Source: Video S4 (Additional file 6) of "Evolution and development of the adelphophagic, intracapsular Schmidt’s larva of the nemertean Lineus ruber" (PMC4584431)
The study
The authors describe the development of the ribbon worm Lineus ruber, from the laid egg to the juvenile. Females lay eggs packed in capsules, which are embedded in a jelly string (the egg mass). The authors use live observation, staining of fixed embryos for F-actin, nuclei and dividing cells, and gene expression.

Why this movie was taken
It is part of the basic description of live development, at a late stage when juveniles are present. Adults were wild-collected near Bergen, Norway; egg masses were kept in filtered seawater at 14 °C. No treatment, label or fluorescent marker is mentioned for this movie; the frames show natural colour on a dark background, in a single panel. The elongated bodies are juvenile worms and the translucent material is the egg mass. The view differs between the first and last frames. Exact age, frame interval, playback speed and scale are not given, and no clock or scale bar is visible.

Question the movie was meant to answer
How do late-stage juveniles behave in relation to the egg mass, and how does each worm move and change shape?

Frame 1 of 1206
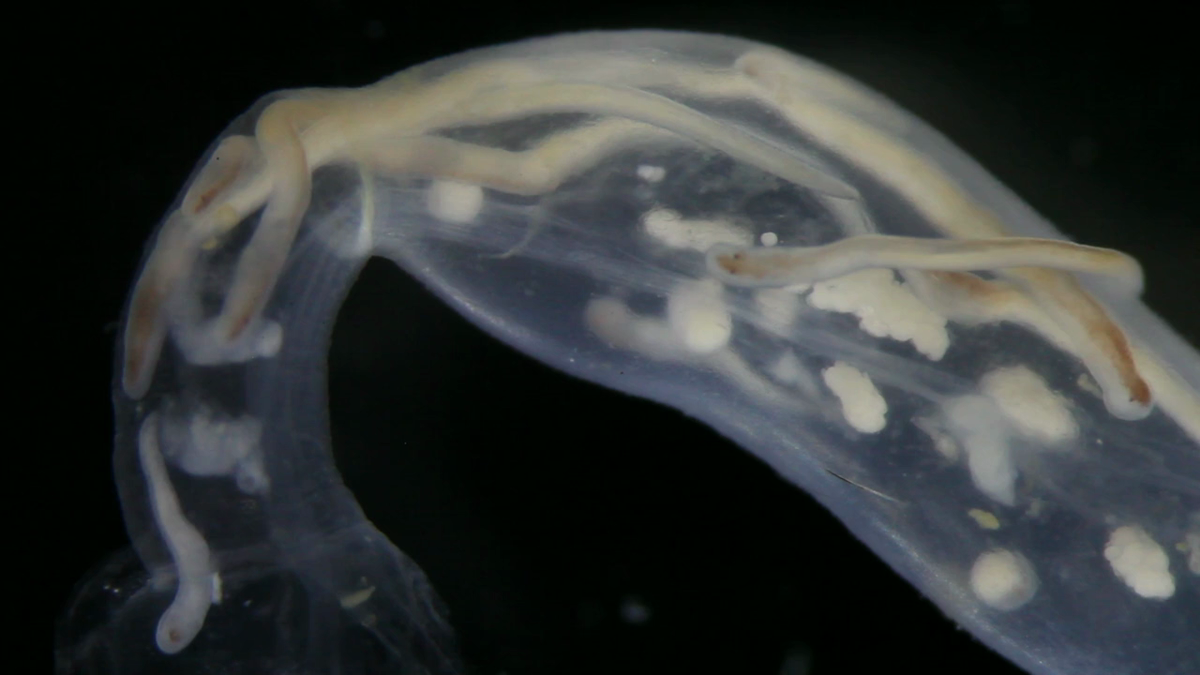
Juvenile ribbon worms of *Lineus ruber* occupy the translucent jelly string in which their mother laid her egg capsules. From other work, the embryos in a capsule become Schmidt's larvae, which can feed on sibling embryos (adelphophagy; PMC5104510), so the emerging juvenile probably carries a yolk-rich food supply. Nemerteans generally glide on a ciliated, mucus-coated epidermis. Their only coelom is the small cavity around the proboscis (PMC8593623), so circular and longitudinal body-wall muscles squeeze mainly against soft, constant-volume tissue and gut: circular contraction makes the worm thin and long, longitudinal contraction short and thick. The movie asks how juveniles use these abilities in and around the egg mass.

Here several juveniles are already slender worms, well past the larval stage, and they remain in or against the jelly. One is already outside: the sharply outlined worm crossing the white masses hangs its tail end over the jelly's outer margin into open water. Many others lie lengthwise along the outer side of the bend, bundled and overlapping, so the jelly wall probably guides them. Brownish pigment is concentrated toward one end of several bodies, probably the head, and small dark or reddish spots near some tips are probably eyes. The cream, opaque trunks suggest yolk still in the gut. Body lengths differ markedly, which could reflect unequal feeding, age or momentary contraction. The lumpy white masses nearby are probably unconsumed eggs or arrested embryos. One still frame cannot show who is moving.

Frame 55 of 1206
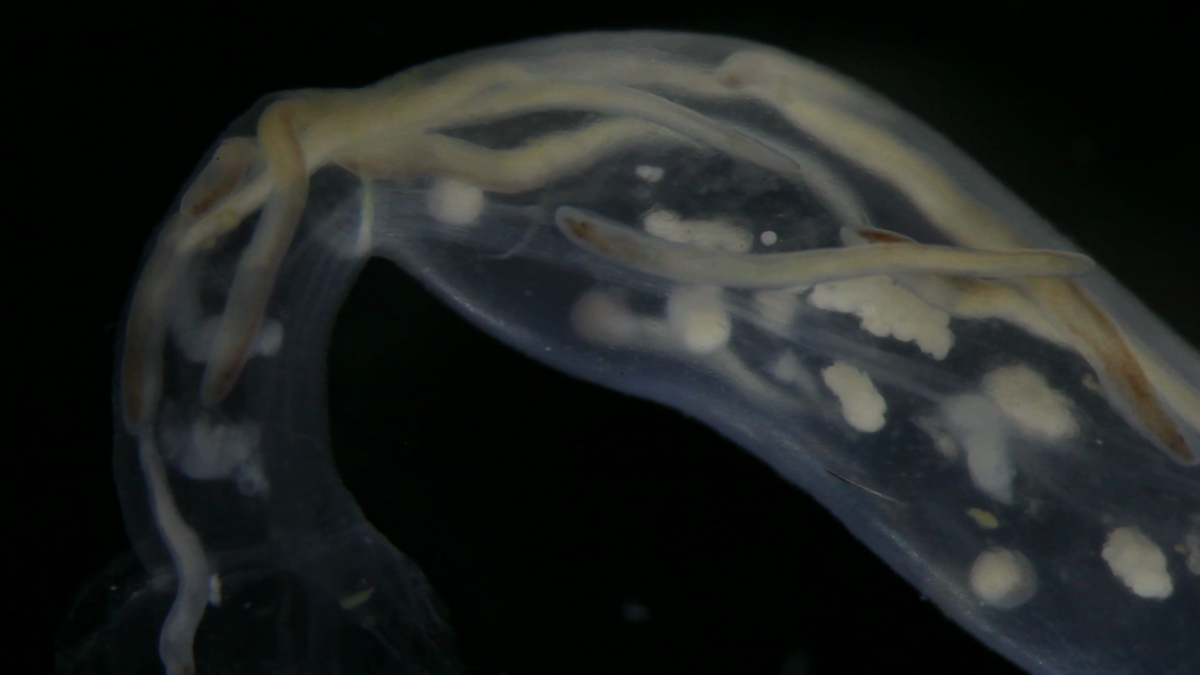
Several juveniles are pushing forward with the pigmented end leading, which strengthens the reading of that end as the head. The worm crossing the white masses shows it best: its head advances steadily while its tail tip follows by only about a third as much, sliding in off the jelly's outer margin, so the body becomes longer and slimmer. Circular muscles are probably squeezing the trunk against its soft contents, while epidermal cilia, not resolvable here, may provide much of the glide over the jelly surface. No travelling contraction wave is evident.

Other heads advance along the jelly at both ends of the bend, and the small worm in the narrow arm thins as its front leaves the view. A reddish-brown head also emerges beside the crossing worm, then nearly stops, while a pointed tail withdraws toward the bundle. The worms therefore move individually and in different directions. The jelly and white masses stay in place, ruling out drift and suggesting that the masses are not motile.

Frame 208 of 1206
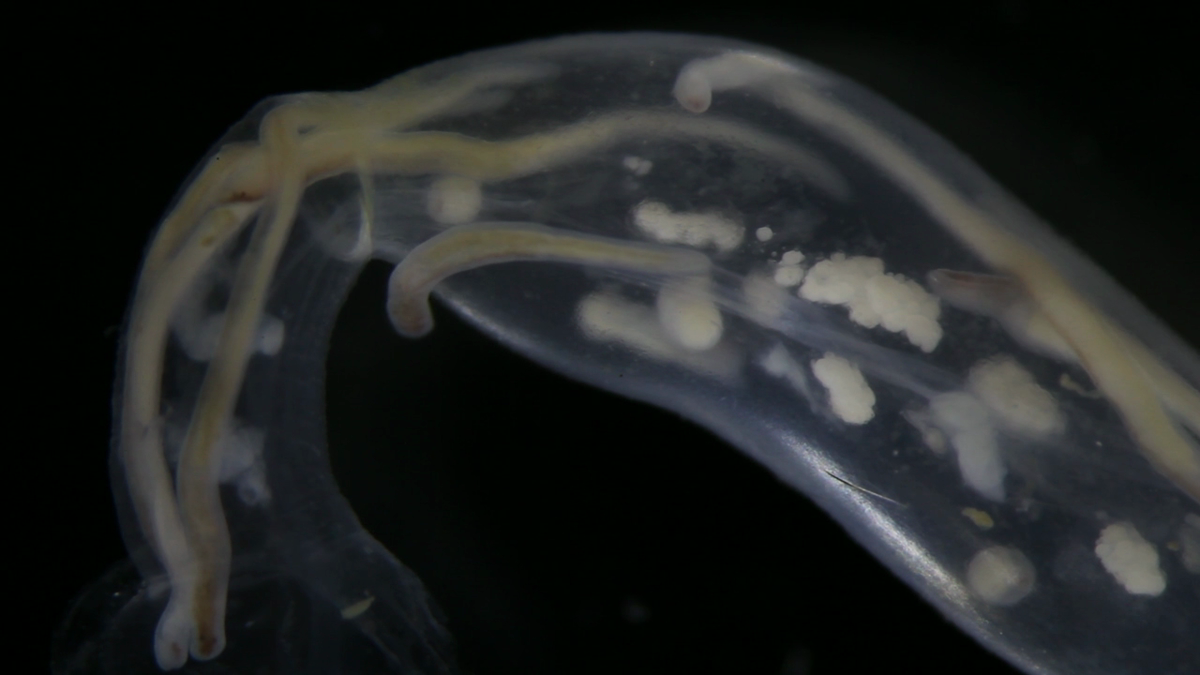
The crossing juvenile carries its head past the inner margin of the jelly into open water. Its tail had overhung the outer margin earlier, so it has probably crawled right across the surface rather than pushed through an opening. At first head and tail advance almost equally, which fits ciliary gliding at nearly constant length. A dissolve between two takes then hides an unknown time, and afterward the worm is clearly shorter with its tail much farther forward. Longitudinal muscles probably drew up the rear, but the shortening itself is not shown. At the margin the front pauses, folded out of view, then reaches beyond the edge as a slim, blurred probe before curling back into a hook. The hook suggests stronger longitudinal contraction along one side, perhaps while probing.

A second head creeps down the narrow arm before the cut and lies much farther along after it, on a thinner trunk. A worm along the outer wall has its reddish tip curled back. The reddish-brown head reverses after the cut, pulling back beneath a larger trunk, so juveniles can retract as well as advance. The white masses remain nearly still, with no sign of feeding.

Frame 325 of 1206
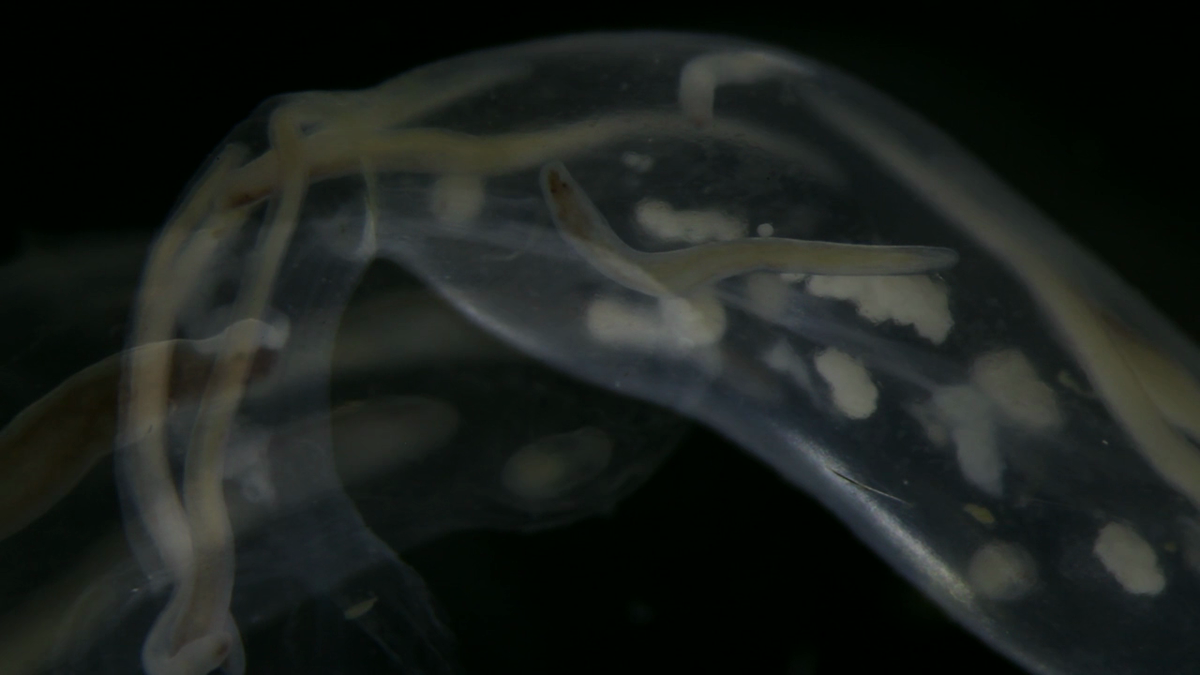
The crossing juvenile abandons the margin and backs up, showing that these worms can travel tail-first. Its head unhooks and straightens as the tail advances over the white mass behind it, carrying the whole trunk backward. The anterior third then flexes sharply and the head stretches toward the outer side of the bend, lengthening the body again. Reversed ciliary beating, rearward muscular extension or both could drive the retreat; the frames cannot separate them. One-sided longitudinal contraction probably produces the turn, perhaps as the worm searches for another direction.

Its sharp outline passes over the white mass without shifting it. With its ends having overhung both jelly margins earlier, this fits a worm crawling on the outside of the egg mass and turning back onto it instead of leaving.

The reddish-brown head withdraws behind the larger trunk, while the ends in the narrow arm advance slightly and curl. The large brown body at frame 325 belongs to another shot fading in, so it is not a worm arriving.

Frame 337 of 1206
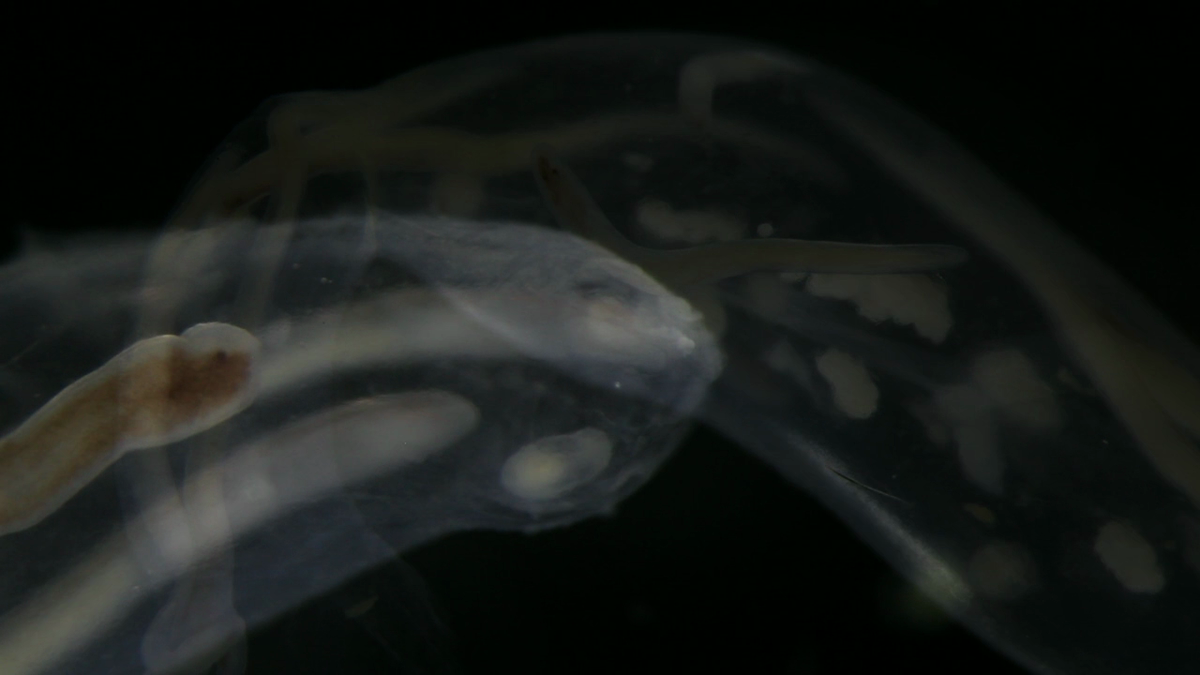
Juveniles in two different scenes are changing length, and the crossing worm stretches at both ends as its shot fades out. Its head creeps on toward the outer bend while its tail tip slides slightly farther back. This favours muscular lengthening, probably circular muscles squeezing the soft, constant-volume trunk, as at least part of the retreat; reversed ciliary gliding alone would carry both ends the same way.

In the incoming shot, a stout juvenile draws its head back a little, and its red-brown front becomes blunter beside a pale, bulging lobe. Longitudinal muscles in the anterior probably shorten while the tissue swells sideways at constant volume. A dark spot in the pigment is probably an eye. Beside it, a second worm pushes its rounded, pale end slowly along the jelly, although that end cannot yet be called head or tail. The oval body with a cream core stays put and is probably an unhatched capsule or an arrested embryo. The overall brightening is the fade, not pigmentation.

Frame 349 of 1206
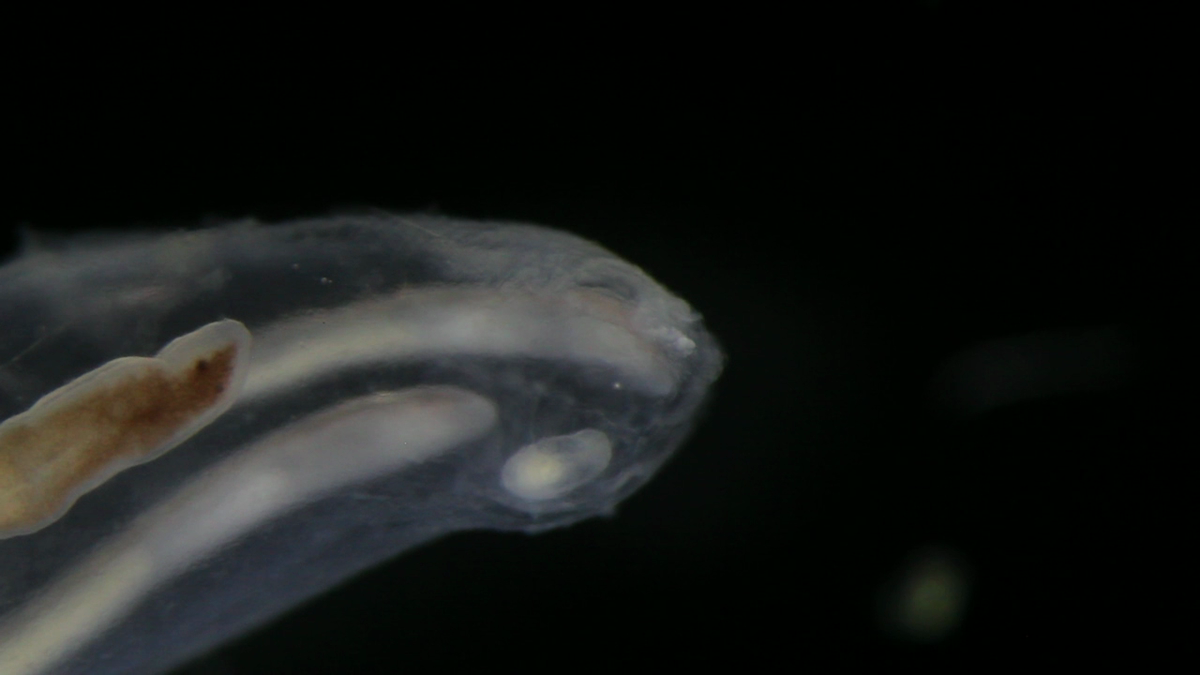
The stout juvenile reshapes its head while its neighbours keep gliding toward the end of the jelly. The stout worm's pigmented front narrows and tilts, its tip drawing back slightly, and the notch behind the pale lobe slides gradually rearward as the trunk just behind stays thick. A local circular squeeze passing backward could do this, as in peristalsis, but the head may also be rolling to show its side. The lobe is therefore probably a moving fold of the flexible head rather than a fixed swelling.

The second worm's rounded end advances steadily without visible thinning, which fits ciliary gliding better than squeezing, although its rear is out of view. A faint reddish tint makes that end probably the head. The oval body stays still as it approaches.

A third, broad worm curves along the jelly's tip, and its pale front slides round inside the end wall by about as much as the second worm advances, so it is active too and follows the wall. It and the second worm look softer than the sharply defined stout one, so the worms probably lie at different depths, perhaps with the stout one at or outside the surface.

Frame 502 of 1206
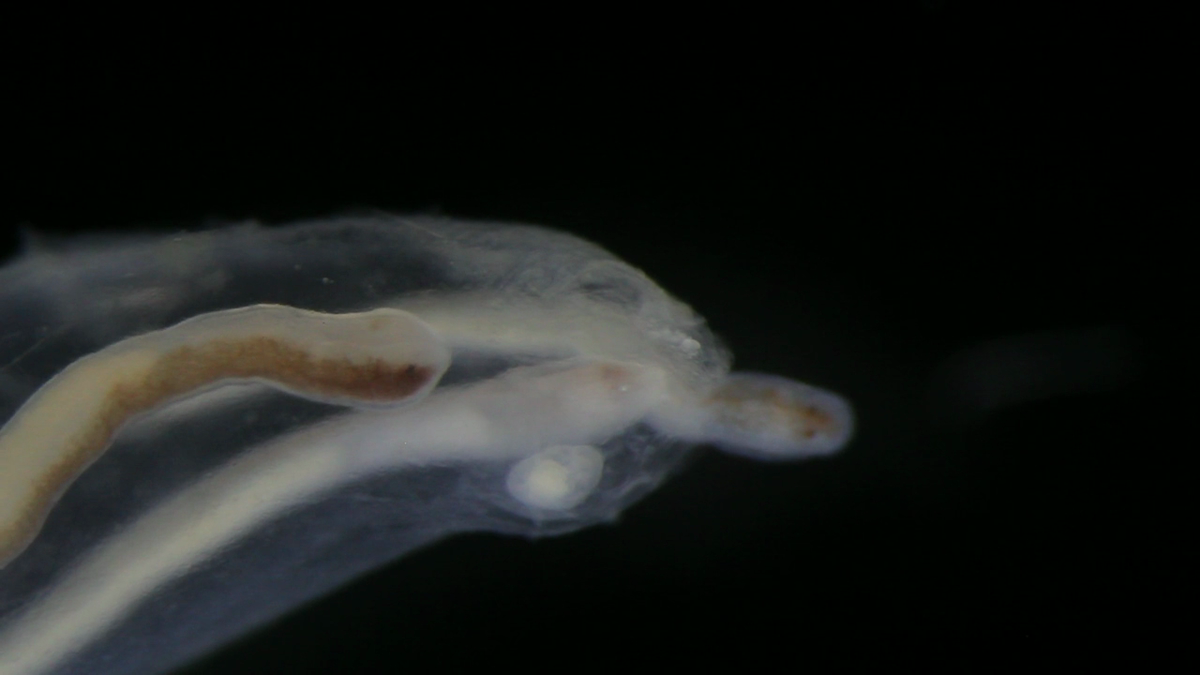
The broad juvenile at the jelly's tip works its head out into open water, the first clear emergence in this movie. Its head first presses along the end wall, protrudes as a small point, then stretches out quickly as a slim probe. The front next shortens and widens with almost no advance, before lengthening farther out. Circular muscles probably drive each thrust, while the swollen head may brace outside the exit as longitudinal muscles draw the trunk through; the body remains pinched there. Whether it forced a weak spot or used an existing hole is unclear.

Pigment and eyespots become distinct only once this head is outside, so jelly had veiled them. That supports the sharply outlined stout worm lying outside or at the surface. It advances and slims while its head alternates between pointed and blunt; pigment now lies along one flank, suggesting it also rolls.

The second worm glides up behind the exit, its reddish patch strengthening the reading of a head.

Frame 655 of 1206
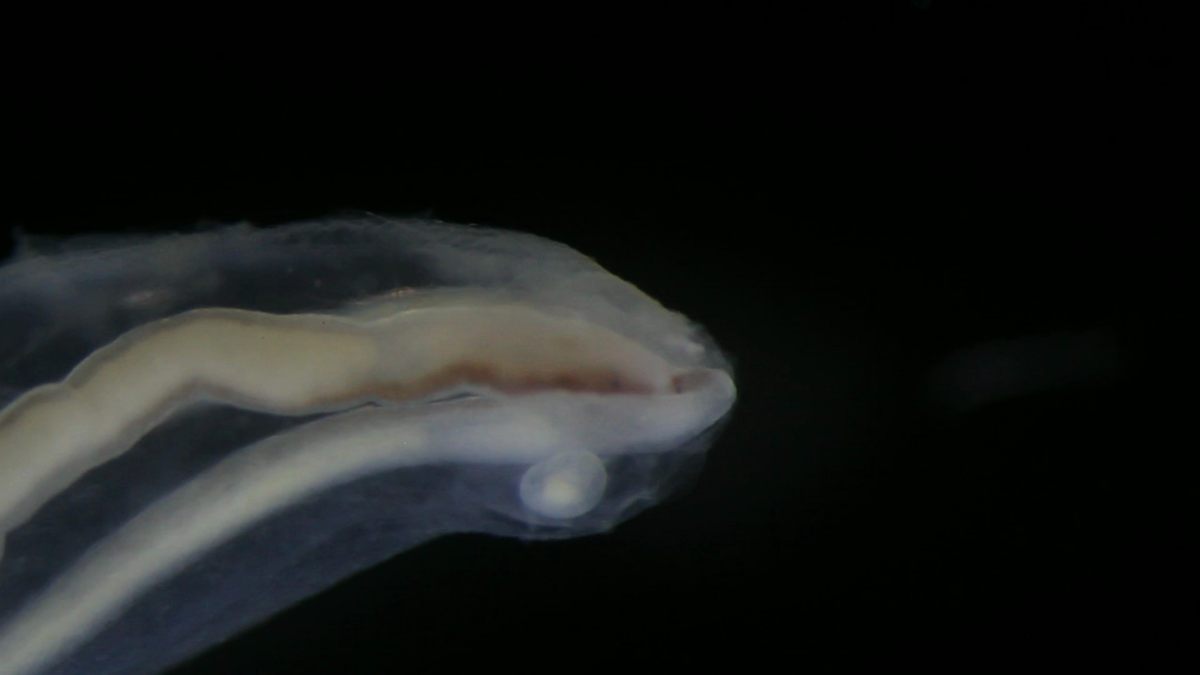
The juvenile that had put its head outside abandons the exit and pulls back into the jelly, so the emergence was reversible probing. Its head first lengthens and sweeps toward the side holding the oval body, probably by circular squeezing with longitudinal contraction along the inner side of the bend. Paired eyespots become plain. The head then shortens into a blunt stub and disappears, about twice as fast as its quickest extension, which fits strong longitudinal contraction. This weakens my earlier idea that the swollen head was bracing to draw the trunk out.

The second juvenile has already slid its pigmented head up to the end wall while the first head is still outside, and the retreating head slips back behind it. Contact in this crowded end could therefore have prompted the retreat, though light or other cues are possible. The second head then tapers to a point that stretches the end slightly outward, but does not clearly enter open water. The stout worm stretches up alongside until its head reaches the same spot. Its front now looks veiled and stays within the end wall, so my reading that it lay outside is doubtful. The oval body turns slightly, perhaps pushed by the crowded worms.

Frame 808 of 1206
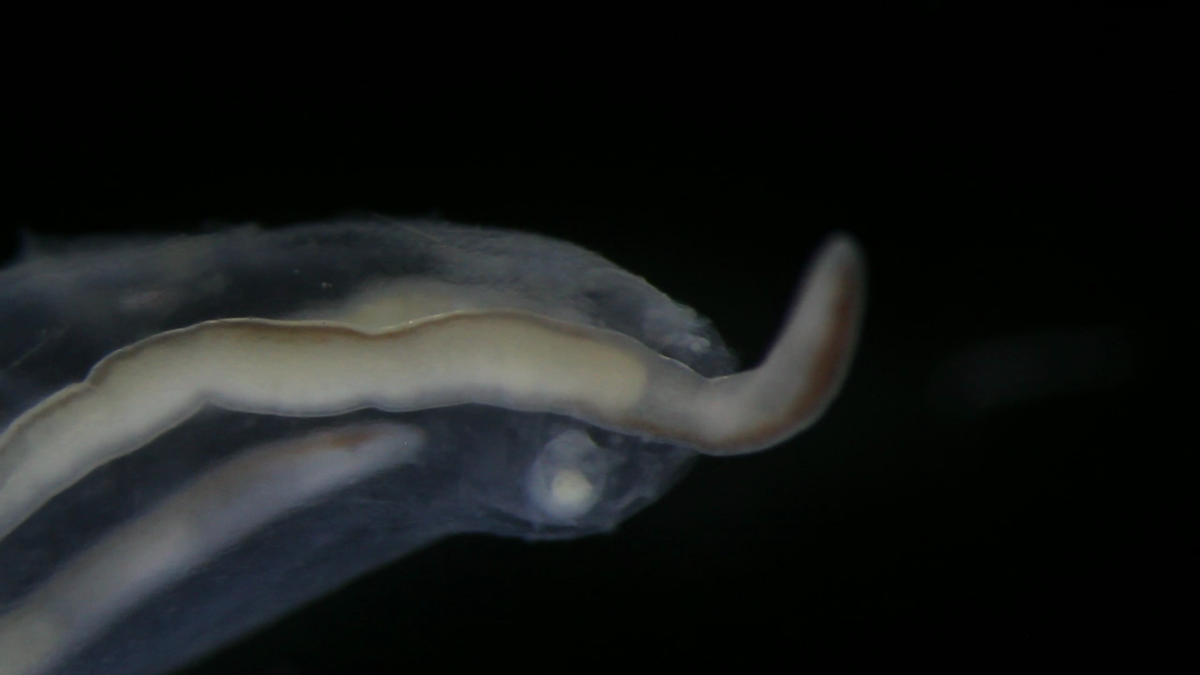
The stout juvenile now pushes its head through the end of the jelly into open water, and its trunk comes along behind. The front of the cream, probably yolk-filled gut advances steadily toward the exit while the distance from there to the head tip changes little, so the whole front moves forward rather than just stretching. The trunk's bends stay nearly in place as the body slides through them, which fits ciliary gliding, though muscular lengthening farther back is out of view. The head emerges pointed, then sweeps up toward the outer side of the bend, fastest late on, probably through longitudinal contraction on the inner side of the curve. Its tip blurs, perhaps lifting out of focus.

The second juvenile backs away, drawing its pigmented tip past the oval body, which confirms that this end is the head. Another veiled, reddish head appears within the jelly beside the exit, then withdraws, probably the broad worm. Crowding may make worms take turns, but no signal between them is visible.

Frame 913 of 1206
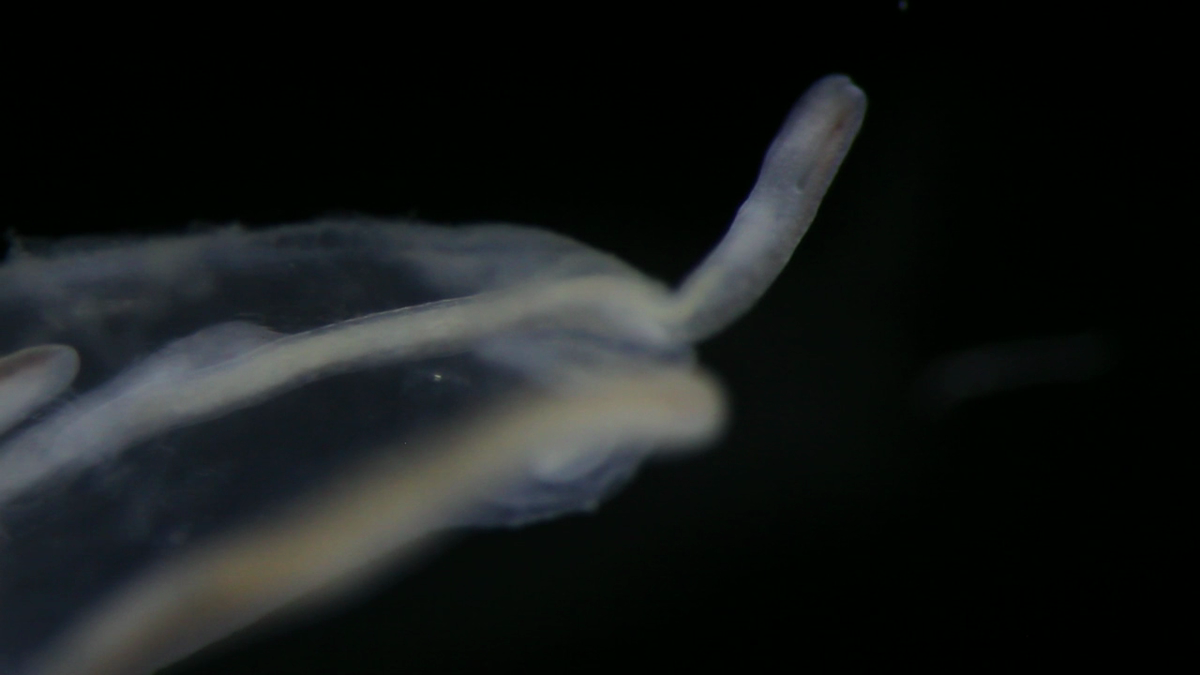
The stout juvenile drives more of its body out, then uncurls and reaches ahead. Its head first lengthens and sweeps on toward the outer bend; it then shortens and thickens while the cream, probably yolk-filled gut follows past the exit, so longitudinal contraction of the front probably helps haul the trunk out. Finally the head swings back in line with the jelly, probably as contraction changes sides, and lengthens again, which fits circular squeezing. The second juvenile keeps backing away.

A new shot then replaces this one, so whether the stout worm left completely is not shown. At the same end of the jelly, a slender worm holds its eyespotted front in open water, with a sharp constriction at the exit and a thin yolky trunk behind. It barely advances and its front thickens slightly, perhaps a pause between thrusts. A broad, out-of-focus worm keeps its rounded, pale end beside the exit while the rest of its body swings from beyond the outer side of the bend, across the jelly, toward the inner side. A sweep about a nearly fixed end points to one-sided longitudinal contraction, and passing freely over the jelly suggests that it lies on the outside. It could be the stout worm after leaving, but the cut prevents matching them. Farther back, a pigmented head enters within the jelly. Repeated use of this end favours an existing opening.

